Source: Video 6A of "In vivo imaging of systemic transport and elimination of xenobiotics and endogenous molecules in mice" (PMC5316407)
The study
The authors set up two-photon imaging of intact liver, kidney and intestine in living, anaesthetised mice, and follow injected fluorescent compounds through the compartments of each organ over time.

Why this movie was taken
It is the liver recording for fluorescein-labelled dextran (10 kDa, 30 mg/kg, tail vein), one of two test compounds; the other is a fluorescent bile salt. The mouse is wild type. Green is the dextran. Red is injected Alexa 546-labelled wheat germ agglutinin, a lectin used to mark the endothelial cells lining the sinusoids (the liver's blood capillaries); a figure legend instead calls the red membrane-targeted tomato, but the video caption says lectin. Blue is presumably the Hoechst nuclear dye; the caption does not say. Single panel, 40x objective. Printed clock 0 to 116 min, 225 frames, about 0.5 min apart on average. Scale bar 50 µm. The exact injection time is not given.

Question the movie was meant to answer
Where in the liver does the dextran signal appear, and how does it change over time in each compartment?

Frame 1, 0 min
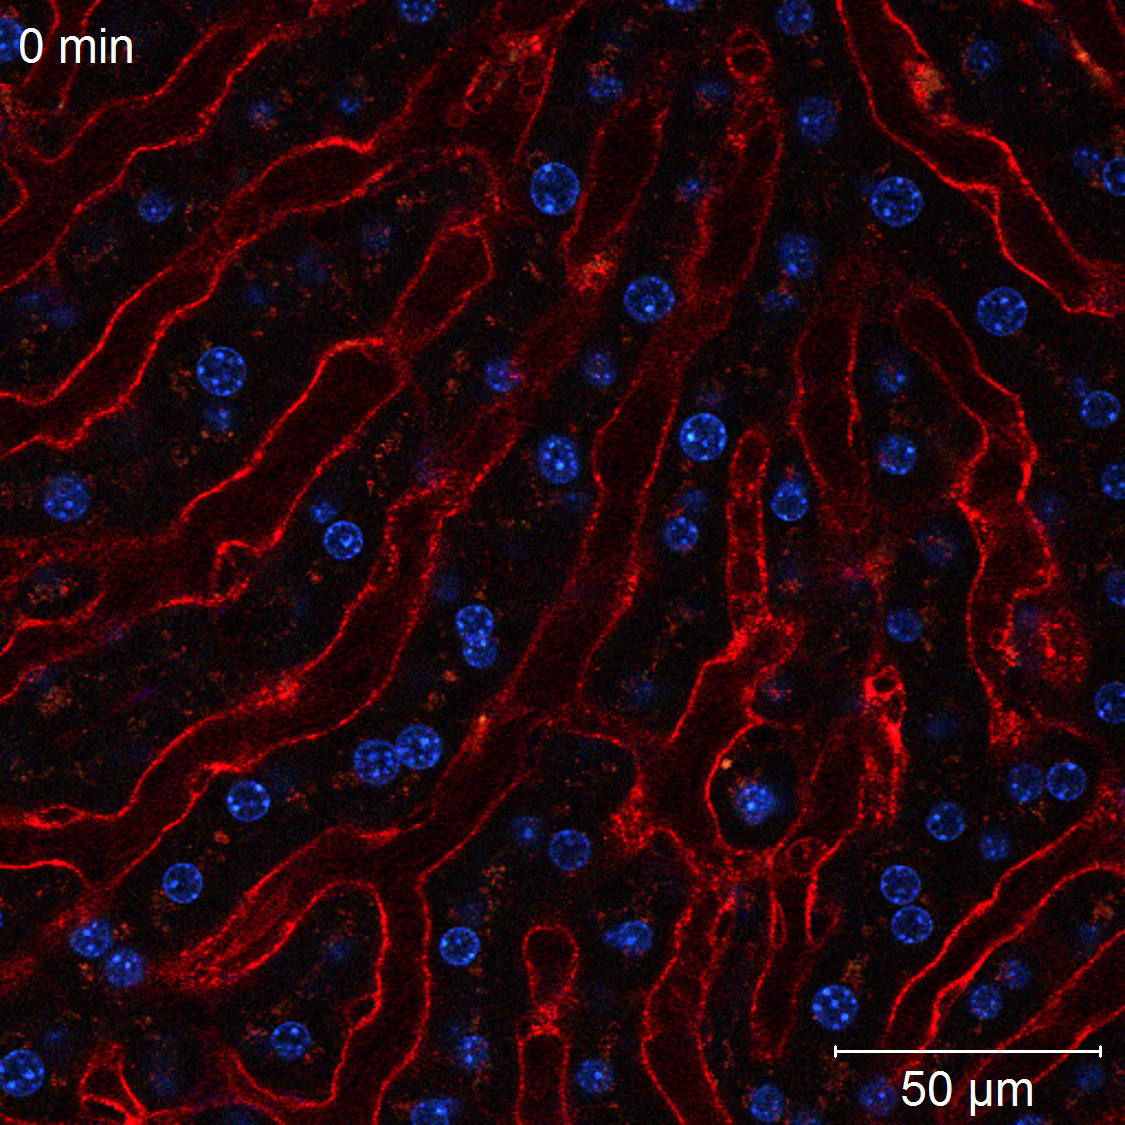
This is living mouse liver, where plates of hepatocytes lie between sinusoids, the capillaries that bring blood to them. The sinusoidal endothelium, outlined by the lectin, is known to be perforated by fenestrae roughly 100 nm wide and to lack a continuous basement membrane, so plasma solutes reach the hepatocyte surface through the thin space of Disse. Hepatocytes can take up solutes through membrane transporters or by endocytosis, and secrete bile into canaliculi between neighbouring cells. A 10 kDa dextran should pass the fenestrae easily but is not a typical substrate for bile-salt transporters. The experiment asks whether it stays in blood, enters cells or reaches bile, and how fast it leaves each compartment, with renal filtration probably clearing much of the plasma pool.

The liver is now at baseline: sinusoids, plates and canalicular regions show no clear dextran signal, so the tracer has not detectably arrived. The branching sinusoids have open lumens, and hepatocytes between them have round nuclei, some paired as in binucleate cells. Faint puncta already lie within the plates, often in rows away from the sinusoids. They are probably autofluorescent lysosomes or lipofuscin near canaliculi, although endocytosed lectin could contribute; later vesicular dextran must be judged against them.

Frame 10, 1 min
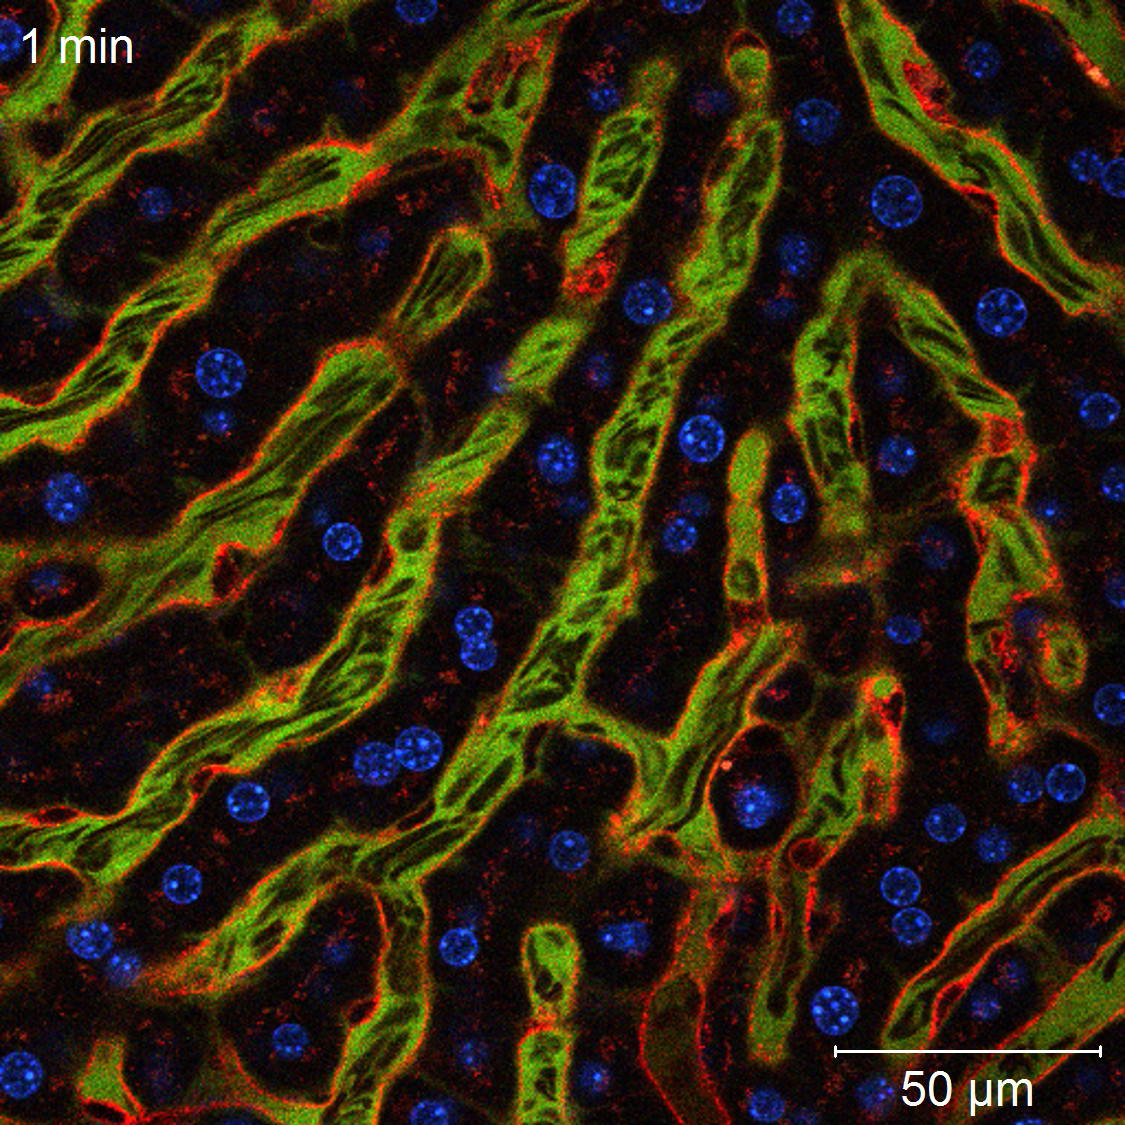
The dextran has entered with the blood and filled the plasma of most sinusoids almost at once, going from undetectable to bright within about half a minute. Elongated dark shapes in the lumens are most likely blood cells, mainly erythrocytes, which exclude dextran and are smeared by flow during the scan; they show the capillaries are perfused. Filling is uneven: some sinusoids light up slightly later, and one branch near the lower edge remains dim, probably because of slower flow or a longer path.

In places dextran reaches the lectin-marked endothelium and a little beyond, with faint thin extensions between hepatocytes. This fits passage through fenestrae into the space of Disse and its intercellular recesses, though out-of-focus plasma signal could contribute and this layer is barely resolvable. Hepatocyte interiors stay dark, the puncta gain no dextran, and no canalicular network appears, so uptake or transfer to bile is not detectable yet.

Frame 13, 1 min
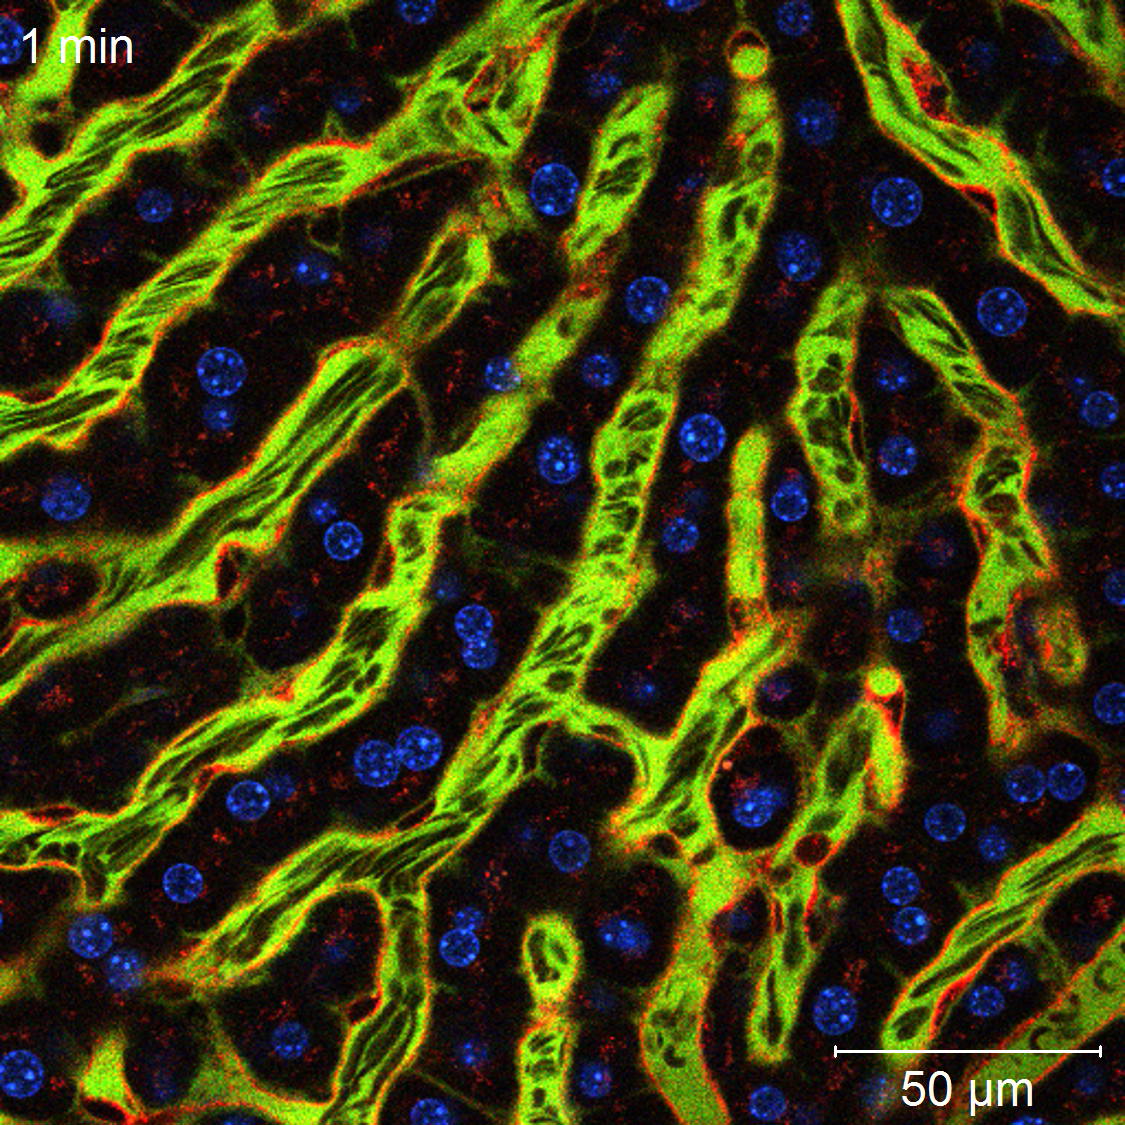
The plasma dextran pool is still building up, so delivery by the blood still outpaces clearance. Nearly every sinusoid carries more dextran than before, with most of the gain coming late in the interval, while the lectin-marked endothelium and the nuclei do not brighten in step. This probably reflects the rest of the injected dose arriving and mixing. The branch near the lower edge that stayed dim has now filled, so it was perfused but delayed, not blocked. Blood cells remain as dark gaps in shifting patterns, showing that flow continues.

With higher plasma dextran, the thin spurs reaching from sinusoids between hepatocytes are easier to follow. Their continuity with the vessel edge supports dextran spreading through the space of Disse into intercellular recesses, although slight focus shifts alter which ones are visible. Hepatocyte interiors remain dark and the puncta gain no dextran. No connected canalicular network has appeared, so dextran still looks confined to plasma and the adjoining extracellular space.

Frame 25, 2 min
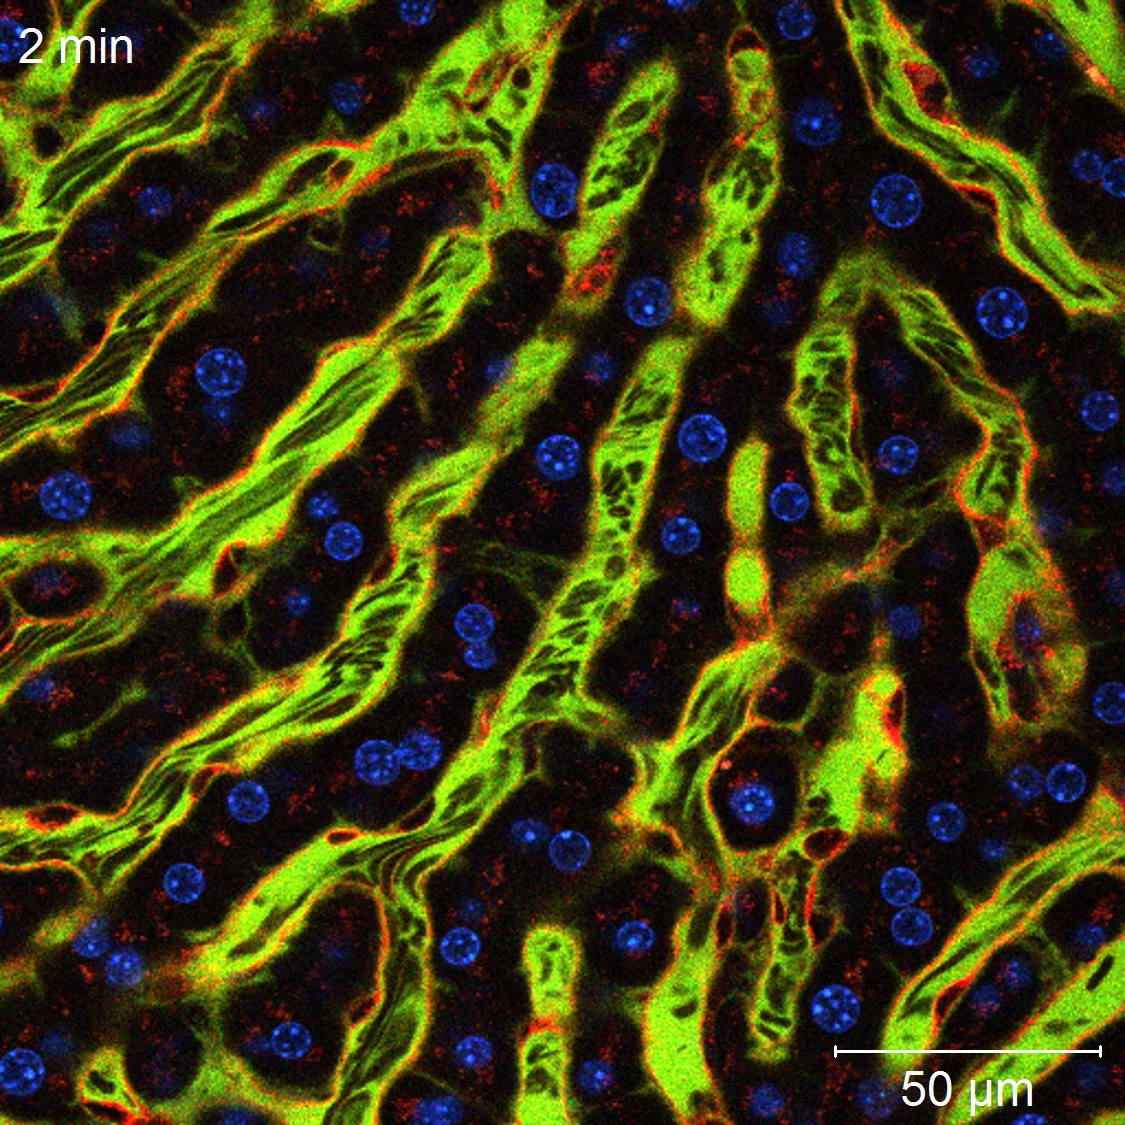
Plasma dextran has stopped rising steeply and is near a plateau, so over this minute or so delivery and loss are roughly balanced. Sinusoids stay similarly bright, with only small fluctuations and no sign yet of clearance. Blood-cell shadows keep changing arrangement, so perfusion continues. Some sinusoid segments seem to join, separate or narrow, but these changes reverse as the tissue shifts through focus, probably with breathing, and need not mean constriction.

Extracellular dextran remains visible in fine spurs and loops between hepatocytes, consistent with rapid access to the space of Disse and its recesses. One short strand within a plate is clearer now and has no visible link to a sinusoid. It could be a recess connected out of plane or, less likely, a canalicular segment; a single isolated strand is not evidence of bile secretion. Hepatocyte interiors stay dark and the puncta gain no dextran, so cellular uptake is still undetectable.

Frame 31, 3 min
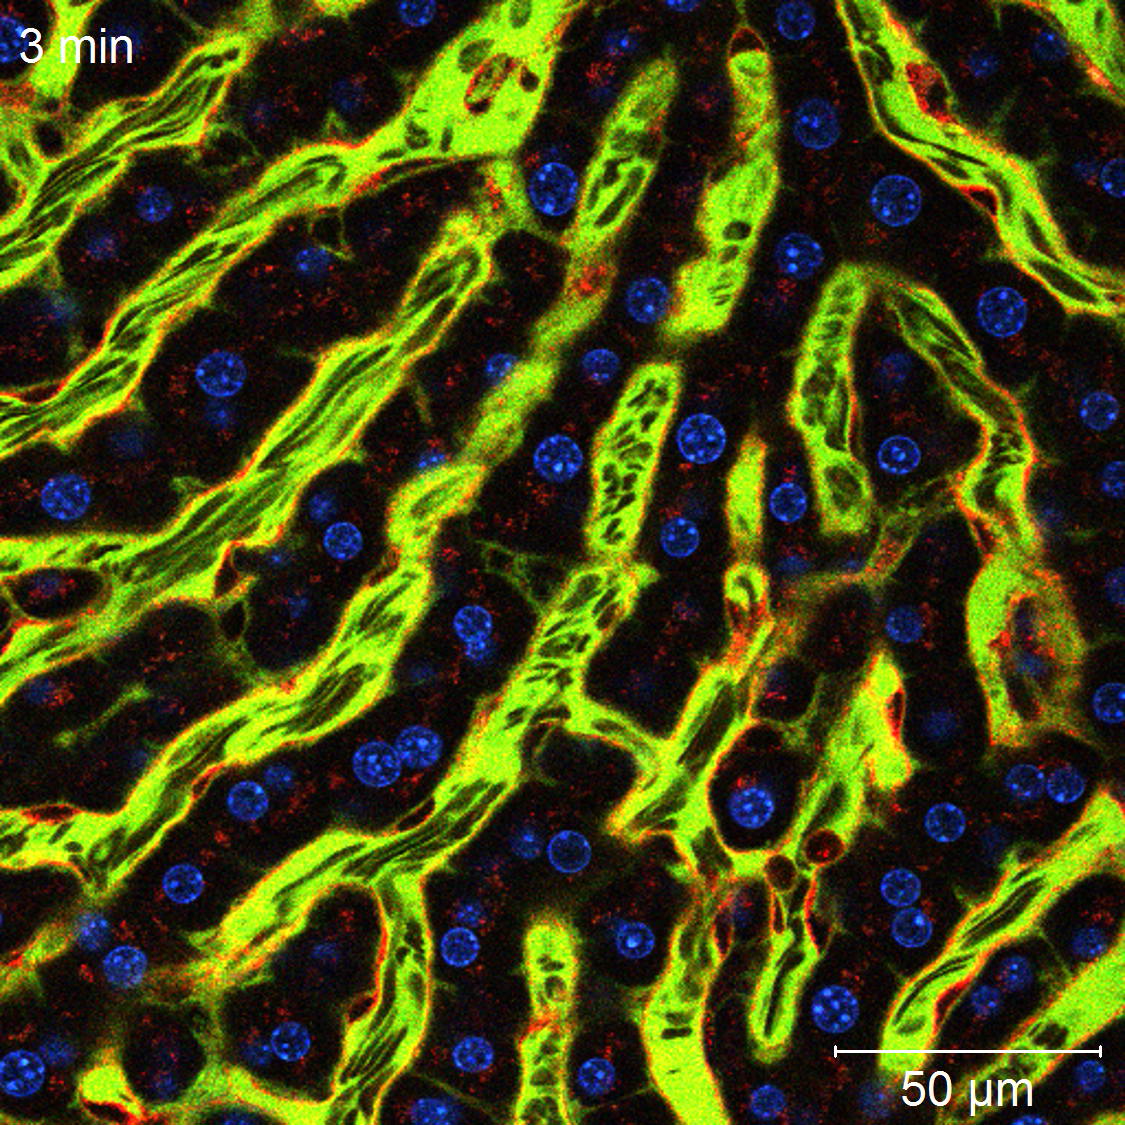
The liver receives a second rise of plasma dextran: between about 2 and 3 min sinusoids brighten by roughly a fifth to a quarter, and cell-free plasma approaches the top of the display range. Nuclei and lectin-marked endothelium do not brighten in step, and the same plane stays in view, so more tracer has probably arrived, perhaps a late part of the injected dose still mixing into the blood. Delivery therefore still outpaces renal and hepatic loss. Blood-cell gaps keep rearranging, so most sinusoids remain perfused.

Where sinusoids branch beside a hepatocyte almost encircled by dextran, one to three round, lectin-rimmed bodies about 7 µm across stay at the mouth of a narrow branch. They hold their place far longer than the streaming erythrocytes and are probably leukocytes slowed or lodged there, although Kupffer or endothelial cells cut in cross-section are possible. Beyond them the branch changes from crowded with blood cells to nearly cell-free plasma and back to a few elongated cells. Partial obstruction could let plasma pass while intermittently holding back erythrocytes, but focus shifts also contribute.

The isolated strand within the plate has neither grown nor joined a network, which gives no support for bile secretion. Hepatocyte interiors and puncta still gain no dextran.

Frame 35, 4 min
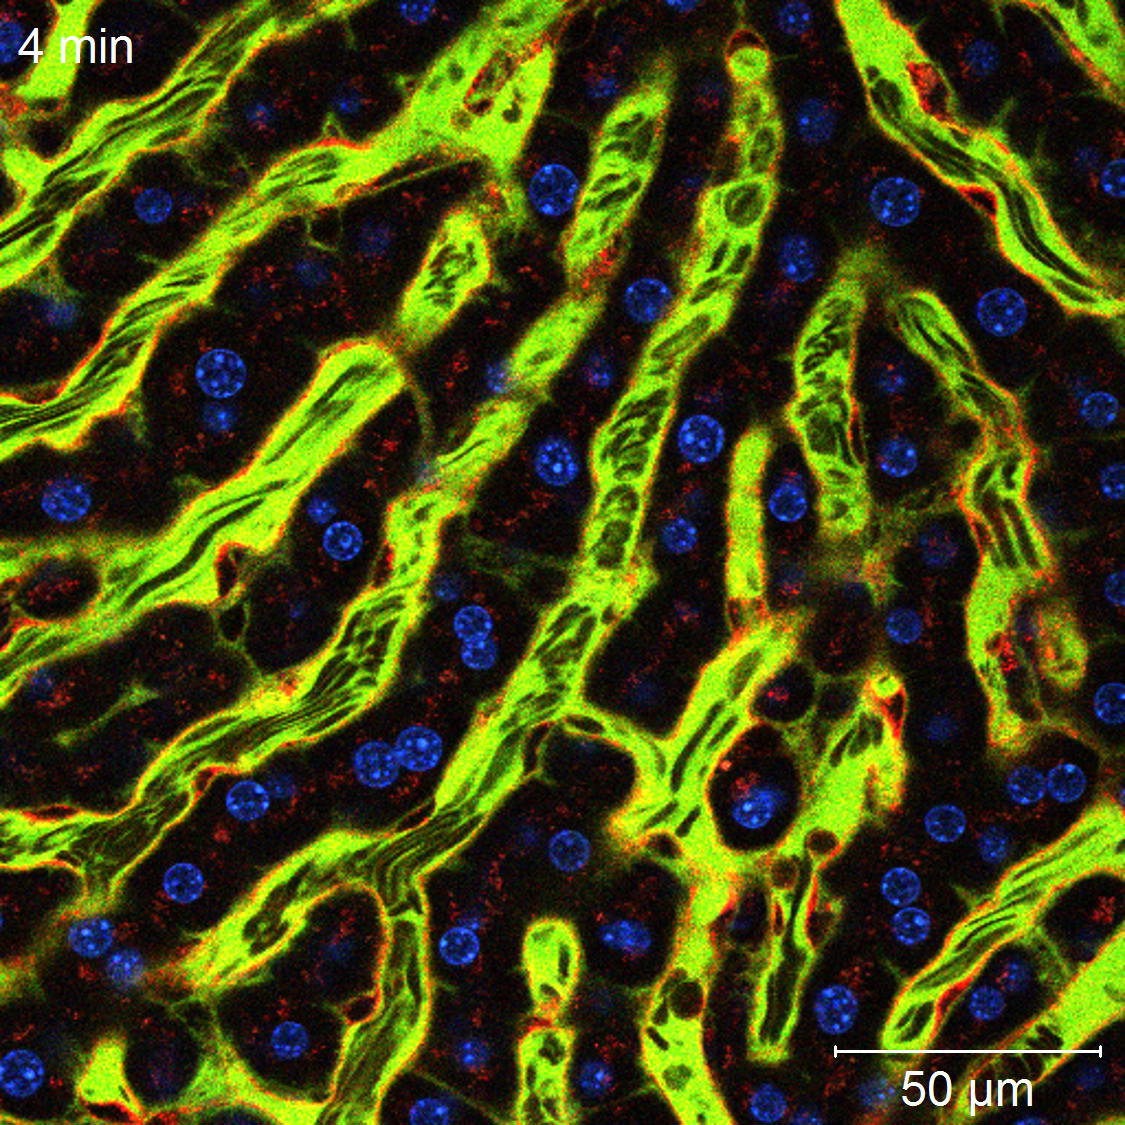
Plasma dextran now holds at its highest level so far, having stopped rising; the brightest cell-free plasma is at the top of the display range, so a small further change there could go unseen. Blood keeps flowing through parallel sinusoids and the narrow cross-branch joining two of them, where elongated, dextran-excluding cells come and go, apparently in single file. Such cross-links are known to let blood redistribute around local resistance. The long central sinusoid now looks continuous, probably because the tissue shifted through focus rather than because a vessel opened.

Two of the round bodies remain at the branch mouth beside the encircled hepatocyte, which favours adherent leukocytes or resident cells over passing erythrocytes. The branch beyond still contains plasma and changing blood-cell shadows, so it is not fully blocked. Late in the interval, a similar body about 7 µm across appears in the neighbouring sinusoid and briefly holds its place. It is possibly another slowed leukocyte, though a focus shift could also have revealed it.

The isolated strand is unchanged, and hepatocyte interiors, puncta and canalicular regions still show no detectable dextran gain.

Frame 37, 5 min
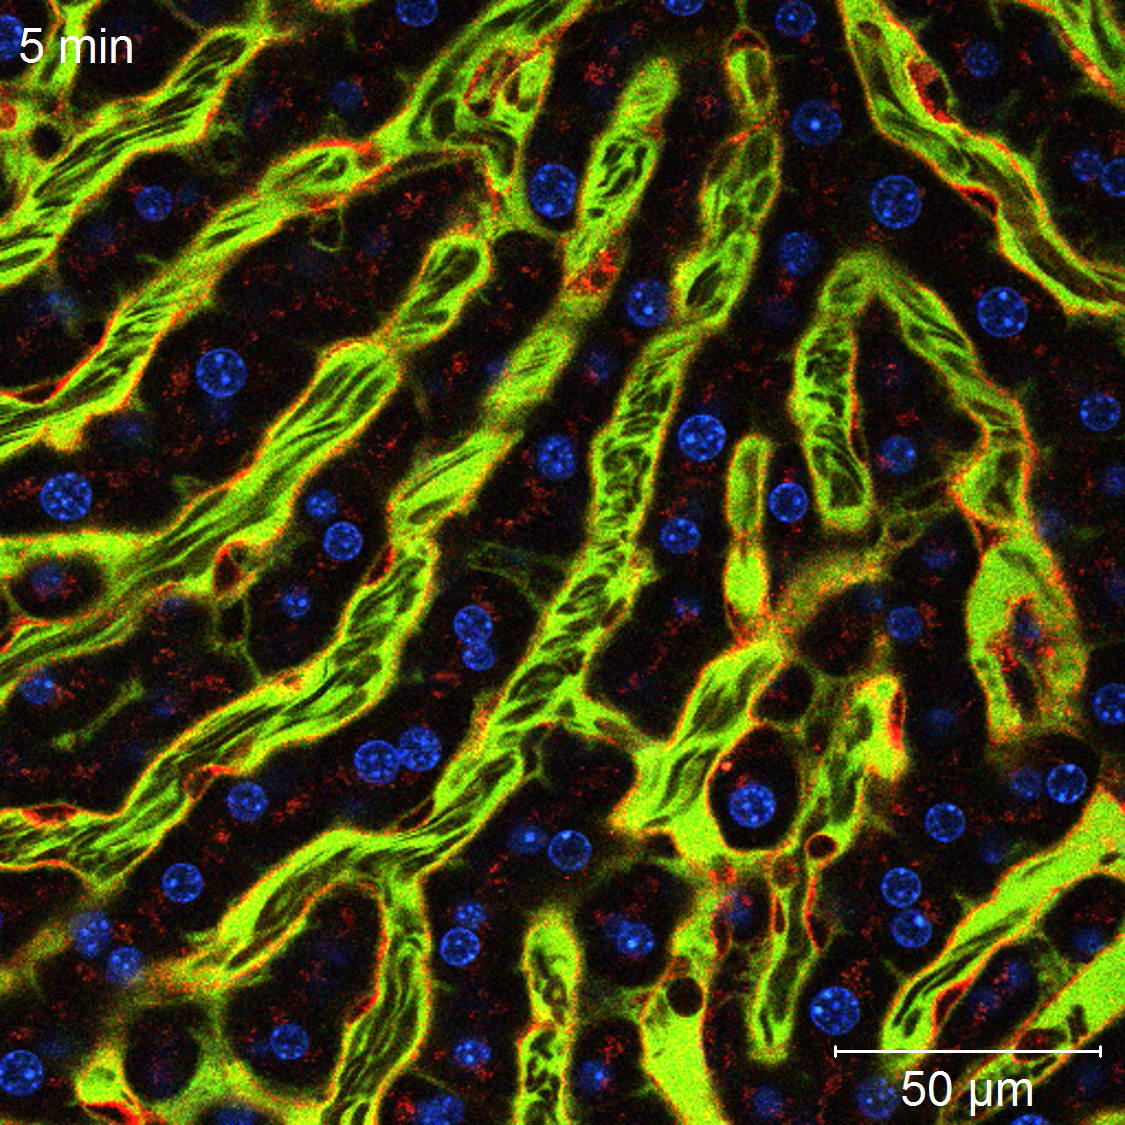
Plasma dextran has passed its peak and begins to fall: sinusoids are about a tenth dimmer at 5 min than at 4 min in a closely matched plane, beyond ordinary flicker, while nuclei and lectin are unchanged. Mixing into the rest of the extracellular space and early renal filtration probably both contribute. The tracer is still in its vascular and extracellular phase, and blood-cell shadows keep rearranging in most sinusoids. Two segments that looked separate now form a continuous arch, most likely because their junction entered the focal plane.

The round body in the sinusoid below the encircled hepatocyte has held its place throughout the interval, which strengthens the case for an adherent leukocyte or resident cell. Just beyond it, the lumen now holds almost cell-free plasma, as would happen if it intermittently held back erythrocytes, though the flow direction is unknown.

In the right-hand sinusoid, dextran now surrounds a lectin-flecked body with a faint nucleus. This could be a Kupffer cell bearing lectin, or tissue between two joining branches. It shows no obvious dextran uptake. Hepatocyte interiors and puncta also gain none, and the isolated strand neither grows nor joins a canalicular network.

